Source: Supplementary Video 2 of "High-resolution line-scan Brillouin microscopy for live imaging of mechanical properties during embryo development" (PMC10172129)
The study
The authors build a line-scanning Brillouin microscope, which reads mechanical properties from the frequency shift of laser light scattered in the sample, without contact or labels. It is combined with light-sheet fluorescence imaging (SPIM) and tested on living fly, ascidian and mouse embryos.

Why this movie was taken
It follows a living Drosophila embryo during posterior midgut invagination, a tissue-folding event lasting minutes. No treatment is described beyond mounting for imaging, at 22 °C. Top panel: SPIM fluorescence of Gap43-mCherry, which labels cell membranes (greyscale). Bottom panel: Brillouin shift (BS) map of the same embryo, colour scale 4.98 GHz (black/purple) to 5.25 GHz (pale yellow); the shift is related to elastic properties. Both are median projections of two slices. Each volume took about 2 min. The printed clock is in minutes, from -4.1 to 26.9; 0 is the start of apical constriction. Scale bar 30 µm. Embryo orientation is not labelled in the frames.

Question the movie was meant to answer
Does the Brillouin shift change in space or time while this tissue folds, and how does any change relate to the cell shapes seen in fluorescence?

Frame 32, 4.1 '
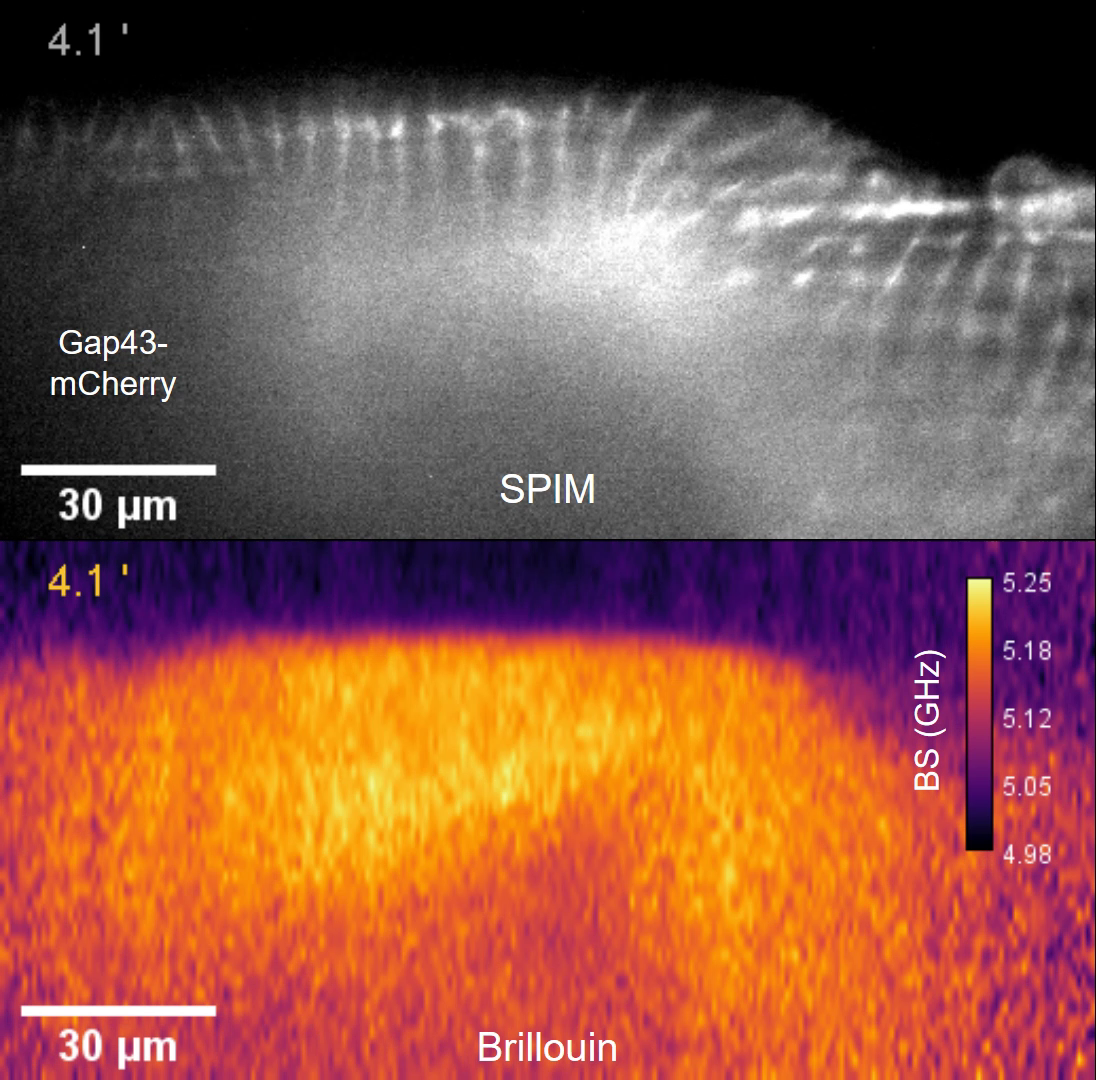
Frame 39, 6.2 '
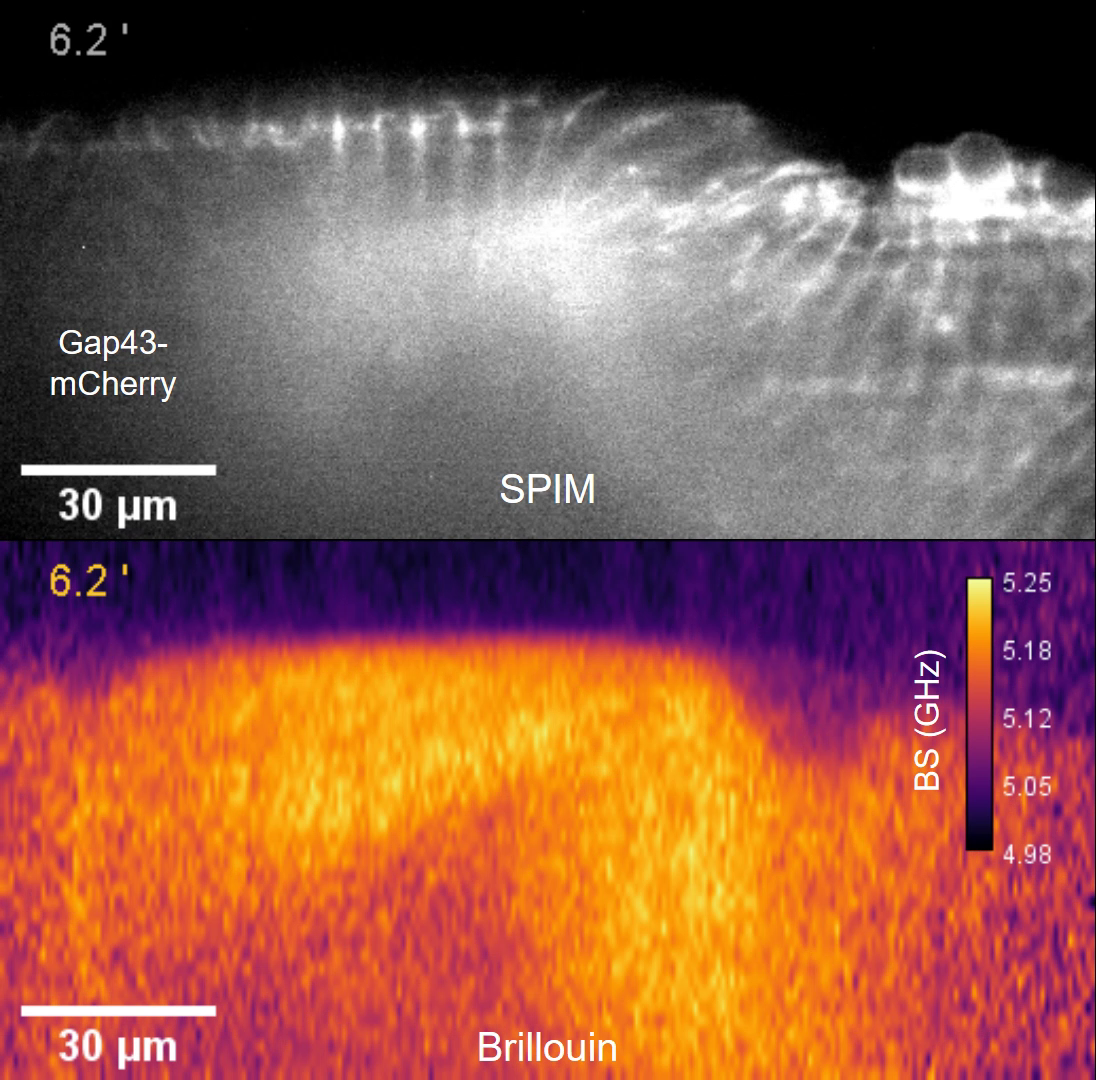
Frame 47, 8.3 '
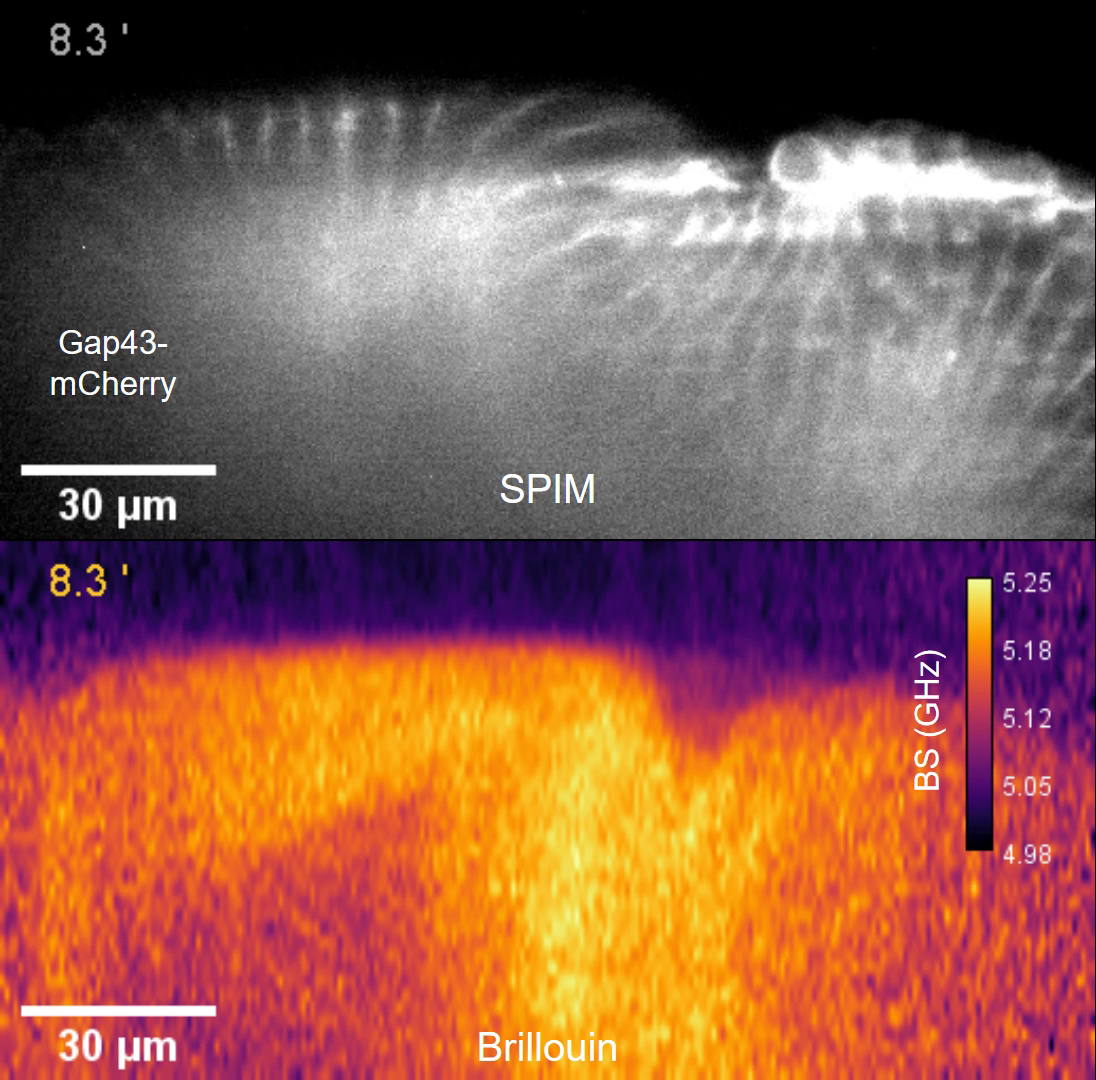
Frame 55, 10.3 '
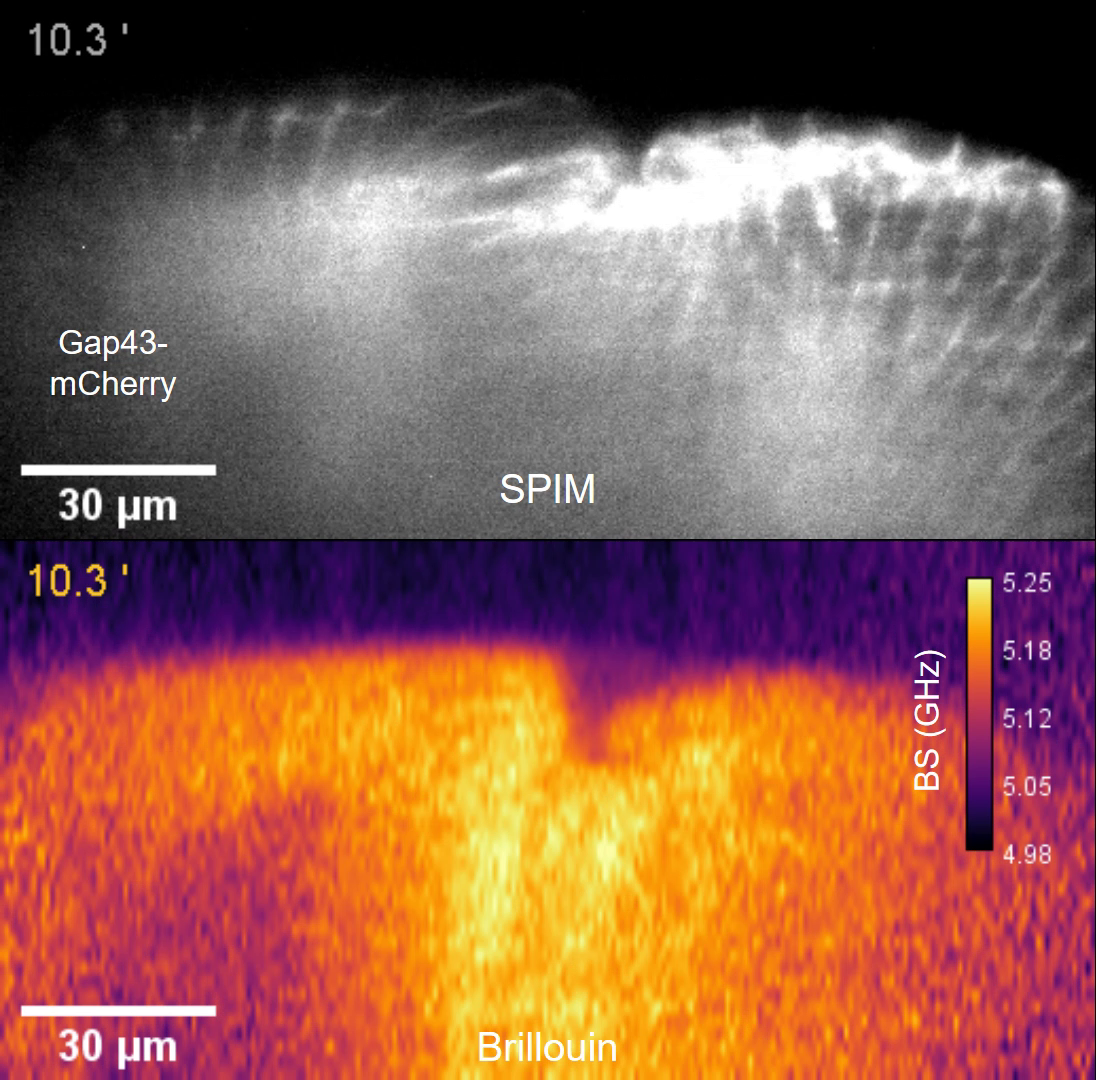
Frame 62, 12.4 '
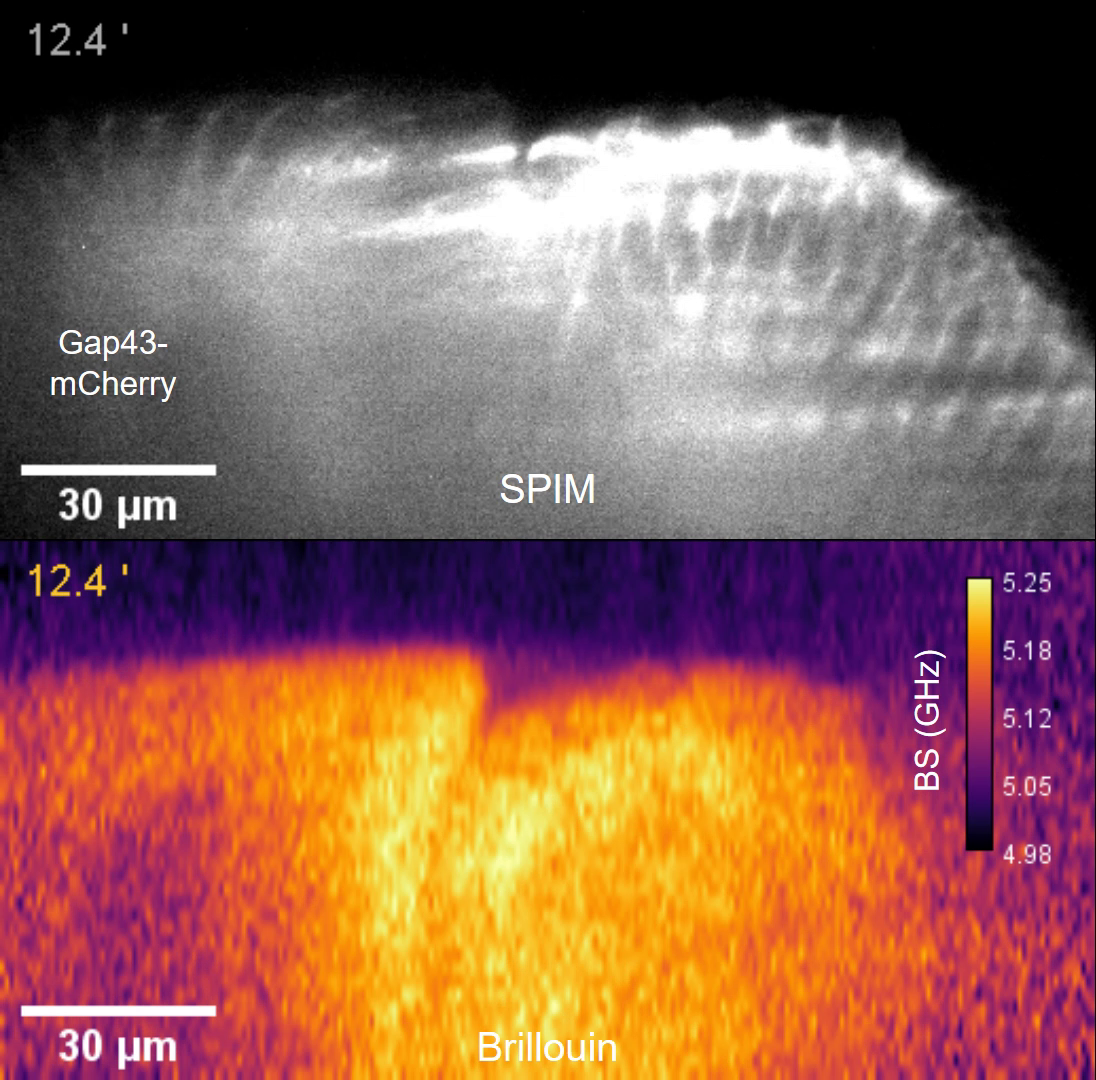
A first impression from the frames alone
A small second surface notch with a higher-shift streak beneath it, possibly a dorsal transverse fold forming ahead of the midgut. Seen: in the Brillouin map at 6.2 min the outline dips slightly near the edge of view, with a narrow vertical higher-shift streak beneath. At 8.3 min a similar feature is closer to the edge. In fluorescence at 8.3–10.3 min the outer surface rounds downward there and membranes lean away, so the tissue between the two sites looks like a dome. Established: dorsal transverse folds form on the dorsal epithelium during gastrulation by a mechanism different from apical constriction (junction lowering). Inference: if this is such a fold, the movie holds a second, mechanistically different fold that also carries a local shift rise, allowing an internal comparison. The notes did not mention it.

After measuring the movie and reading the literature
Second small fold ahead of gut fold
In one fly embryo a shallow second dip appears for a few minutes about 100 µm ahead of the folding gut, most likely a dorsal fold; the higher Brillouin reading near it lies deep below the surface, and a related later paper already reports such a rise in dorsal folds.

What cannot be settled comes first. There is no junction marker, no wider field and no second embryo, so the identity and mechanism of the second fold are untested. One test that could be run, whether the superficial cells at the dip carry the higher Brillouin shift, came out against it.

The dip itself is real. In this one embryo, while the posterior midgut folds and is carried forward, a shallow dent appears about 100 µm ahead. The Brillouin outline is flat at 2.1 min, dips near 20 µm from the left edge at 4.1 min and at 14 µm at 6.2 min, about 2.7 µm below its left shoulder, then breaks up near the edge at 8.3 min. It is clear in 3 of 16 time points. The membrane channel shows a dip of similar size at 6.2 min, but not clearly at 4.1 or 8.3 min.

The streak is weaker. After removing the usual edge pattern, the excess is 15.0 MHz at 6.2 min and 12.0 MHz at 8.3 min, against 3.7-8.5 MHz at other times up to 16.5 min. In a deep band common to both sides, the mirrored right edge reaches 12.5 MHz, so 6.2 min (17.1 MHz) stands out and 8.3 min (13.6 MHz) is marginal. The excess is distinct only 34-46 µm below the surface, and absent in the top 3-12 µm. Edge noise is higher, and a fixed bump sits nearby. The same filter finds 12-18 MHz at the ventral furrow in Video 1, so it can detect a known fold.

A dorsal transverse fold remains the best explanation of the dip (about 60%): posterior is to the right, the tissue is inferred to be dorsal epithelium, and such folds form at gastrulation (established knowledge). A passive wrinkle pushed up by the advancing midgut, which moves about 13 µm per time point, is the main rival.

The source paper does not discuss a second fold in the passages read. Its Fig. 2f appears to show this embryo, and the panel labelled 11 min faintly includes the shoulder and streak without comment.

The biological idea is already in print. PMC12259986, a line-scan Brillouin study, shows dorsal fold formation and reports an increase in shift, arguing that actomyosin is not the sole source. That is the comparison the first reader hoped for. What is left as new is only the chance of timing both folds in one embryo, and this movie supports it weakly.

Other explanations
(1) Passive wrinkle of dorsal tissue compressed by the advancing midgut and germ band: about 25%. For: the cleft moves left about 13 µm per time point and the dip moves the same way. Against: it forms about 100 µm ahead with smooth tissue between. Cannot be separated from a patterned fold here.

(2) Rounding of one or a few cells, or the plane grazing a curved surface: about 10%. For: the bump to the left is about 9 µm wide. Against: the dip persists over three time points and moves.

(3) Dip is an edge error: about 5%. Against: present in a separate camera channel at 6.2 min.

(4) Streak is edge noise, fixed pattern or less tissue in the light path, even if the dip is real: about 45%. For: 8.3 min (13.6 MHz) barely exceeds the right-edge maximum (12.5 MHz), no rise in the top 3-12 µm, excess deepest down; precision worsens at field edges; fixed bump nearby. Against: 6.2 min (17.1 MHz) exceeds all 16 right-edge values, and the peak lies within a few µm of the dip at 6.2 min (13 against 14 µm). At 8.3 min it lies between two dips, so the match is loose. The Supplementary Note says epi geometry should largely resist refraction effects.

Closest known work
Nearest: PMC12259986 (Nat Commun 2025; opened). Line-scan Brillouin; its Fig. 3b and Supplementary Video 9 show dorsal fold formation in mid-sagittal view, membranes labelled gap43-mCherry, and the text says 'we also observed an increase in the Brillouin shift', used to argue that actomyosin is not the sole source; it lists dorsal folds with ventral furrow and posterior midgut. Same: the phenomenon and the comparison of fold mechanisms. Different: there the folds are the subject and marked; here it is an unmarked edge event. I read text and legend, not the figure image. Left as new: only the possible timing of both folds in one embryo, weakly supported.

PMC12527943 (opened): suggests dorsal folds might manage mechanical stress. No Brillouin passage sought.

PMC12527948 (opened): no match for the dorsal-fold terms.

PMC8675927 (not opened; abstract): model of dorsal fold formation from polarity shifts.

PMC3597240, Wang et al. 2012 (not opened; seen as ref. 36): junction positioning and start of folding.

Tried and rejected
Shift rise in the superficial folding cells: tested by depth below the local surface and not supported (-5.8 and -9.5 MHz at 3-12 µm). Streak at 8.3 min as independent proof: downgraded after the right-edge control. First SPIM outline: rejected, label overlap, redone in a check. Raw streak peaks without pattern subtraction: rejected, fixed bump. Column-wide frequency offset: does not explain all of the rise, but the medium above is 9-11 MHz higher than at the extreme edge. Repeated frames: no new data within a time point. Display scale: matches the lookup table. Video 1 as a test of the dorsal fold: wrong region, used only as a positive control.

